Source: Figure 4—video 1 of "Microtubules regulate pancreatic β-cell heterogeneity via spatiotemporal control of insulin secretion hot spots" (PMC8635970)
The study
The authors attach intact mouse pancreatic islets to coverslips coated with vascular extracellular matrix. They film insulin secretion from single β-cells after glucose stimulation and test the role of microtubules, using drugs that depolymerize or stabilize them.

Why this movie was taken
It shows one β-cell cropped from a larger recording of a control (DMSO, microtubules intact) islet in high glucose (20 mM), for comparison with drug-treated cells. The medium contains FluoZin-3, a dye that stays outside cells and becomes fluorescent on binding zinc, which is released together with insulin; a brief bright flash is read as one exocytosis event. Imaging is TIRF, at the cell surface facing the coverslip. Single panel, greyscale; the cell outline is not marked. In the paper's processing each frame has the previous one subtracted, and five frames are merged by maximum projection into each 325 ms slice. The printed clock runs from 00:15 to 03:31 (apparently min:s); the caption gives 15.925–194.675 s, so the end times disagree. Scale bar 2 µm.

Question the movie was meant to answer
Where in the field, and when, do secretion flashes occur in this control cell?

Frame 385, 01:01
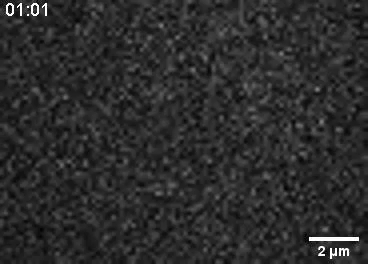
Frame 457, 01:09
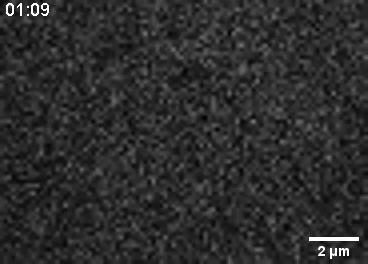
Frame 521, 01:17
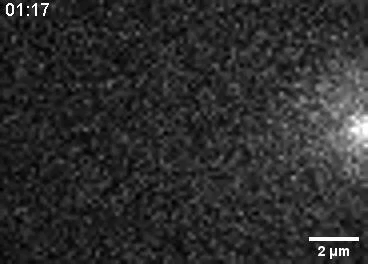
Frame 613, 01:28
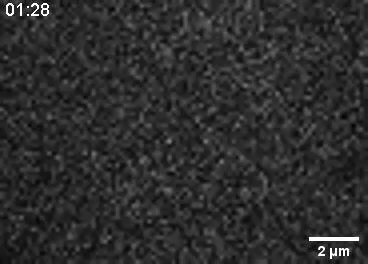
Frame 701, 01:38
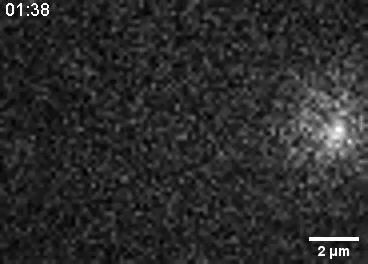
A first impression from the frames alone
Zinc halos from different release sites lean the same way from their cores. The halo is off-centre at several sites several micrometres apart. It reaches farther toward the margin that brightened at 02:11 than away from it (seen by eye at 01:17, 01:38, 01:57, most strongly at 02:30, and in the haze beside the 03:14 spot). The notes treat the lopsidedness burst by burst. A shared direction is a different observation: it could mean the cleft widens or opens on one side, that matrix channels zinc, or that fluid drains that way. An optical cause is equally possible, such as light scattered along the TIRF beam. If it is biological, insulin leaving the cell may also be steered through this cleft. The 01:00 burst is cut by the field edge and cannot test this.

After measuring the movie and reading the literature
Zinc halos lean, but not one way
Some zinc clouds around insulin-release flashes in this one cell are lopsided, but 12 cleanly measured flashes point in scattered directions, which rules out a strong shared lean but not a weak one.

The decisive tests, unsubtracted frames and a reversed beam azimuth, cannot be run on these movies, so nothing here establishes a cause.

When a beta-cell releases a granule, the zinc that leaves with insulin lights up dye in the thin gap between cell and coverslip. The first reader saw several clouds off-centre and thought they leaned one way, as if the gap opened or drained to one side.

Some clouds really are lopsided. Artificial symmetric clouds placed in quiet frames lean at most about 0.1-0.17 µm; 5 of 12 cleanly measured bursts exceed that. Their directions do not agree. The 12 give Rbar 0.26, p 0.47, and 5 of 12 point toward the margin that lit at 02:11; among the 5 clearly lopsided ones it is 3 of 5. Twelve events would have revealed a strong common direction (power 96%), but a moderate one only half the time. Comparing upper-left with lower-left of each cloud, 4 of 15 lean up, 5 down and 6 neither. The up-leaning ones all lie farther right than the down-leaning ones, so a regional difference remains possible.

The reader's own five examples are weak: 02:30 leans 0.11-0.13 µm, 01:38 and 01:57 are marginal, 01:17 is cut by the edge, and 03:14 follows a saturating burst by one slice.

The clip was matched to its parent recording, where edge bursts are whole. Five right-side bursts scatter there. Against my reading, 8 of 12 in-clip events there tilt toward the 02:11 margin at the 3 and 4 µm radii (cosine 0.37 ± 0.21 and 0.29 ± 0.19), and 6 of 12 at 2 µm. The nocodazole cell clip scatters too (37 events, p 0.49). Both pooled islets show weak mean directions, 141° and -5°, which disagree; beam alignment as the only cause is unlikely but a partial share remains.

What repeats is local: bursts within 1 µm, more than 30 s apart, lean alike, firmly in the nocodazole islet (53 pairs) and modestly in control (18 pairs, p 0.023 or 0.15 by radius). Leans tilt toward brighter background in both islets. Uneven light, gap depth, a border, a neighbouring hot spot, or five-frame merging could each produce this.

The source figures and script examined record where and when flashes occur, not halo direction. Uneven excitation in single-azimuth TIRF is established. The shared lean is not supported in this one cell; the same-site lean is a post hoc lead.

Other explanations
1. Cleft-wide steering or drainage in one direction, about 5%. For: 529, 1390, 520 lean up; parent 8 of 12 margin-ward. Against: 5 of 15 lean down; clean events 5 of 12 margin-ward.

2. One TIRF beam axis as sole cause, about 10%. For: weak pooled means in each islet. Against: they point 141° and -5°, and the second drops to p 0.03 without one busy site. Beam azimuth was not found in the passages read, and the dishes differ.

3. Several fusions merged by five-frame maximum projection, about 35% as a contributor. For: processing, hot spots a few µm apart, successive slices lit at different sites. Against as whole story: same-site leans recur after more than 30 s; hot-spot neighbours could still recur, so not excluded.

4. Leans point toward the local group of events or cell interior. Main movie cos 0.30 ± 0.17 (18 events, unfiltered), Fig 4 v2 0.32 ± 0.10 (37), islets 0.21 ± 0.08 (71) and 0.12 ± 0.05 (247). But within compact clusters the control is opposite, -0.19 (47 events), and nocodazole 0.05 (165). Undecided.

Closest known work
Nearest opened: PMC8635970 (source): same bursts, position and time only; halo direction is left unmeasured. PMC4550233 (opened): single-azimuth TIRF gives streaks, shadows and uneven excitation; same optical class, not zinc. PMC4079948 (opened): granule fusion in intact islets is biased to the vascular face; concerns fusion sites, not later spread. PMC5525284 and PMC10250740 (not opened, abstracts only): membrane-cargo spread model; hot spots as adhesions. Left as new: only the post hoc same-site lean. Seven searches found no paper on zinc halo direction.

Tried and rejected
Disc centroids without local background and the dim spots 865/1510: unusable vectors. First parent run returned nothing, rerun as a check. The unfiltered 18-event test included saturated and ring events, so it was redone on 12 clean events. Beam-axis lean tested across two islets. Events outside the crop in the control islet lean weakly up-left (66 isolated: p 0.006 at R 4, 0.07 at R 3, 0.44 at R 2), radius-dependent. Inward-pointing lean: mixed. No duplicate frames. Printed clock appears about 10% fast: 553 slices at 325 ms is about 179 s, as in the caption (inference).

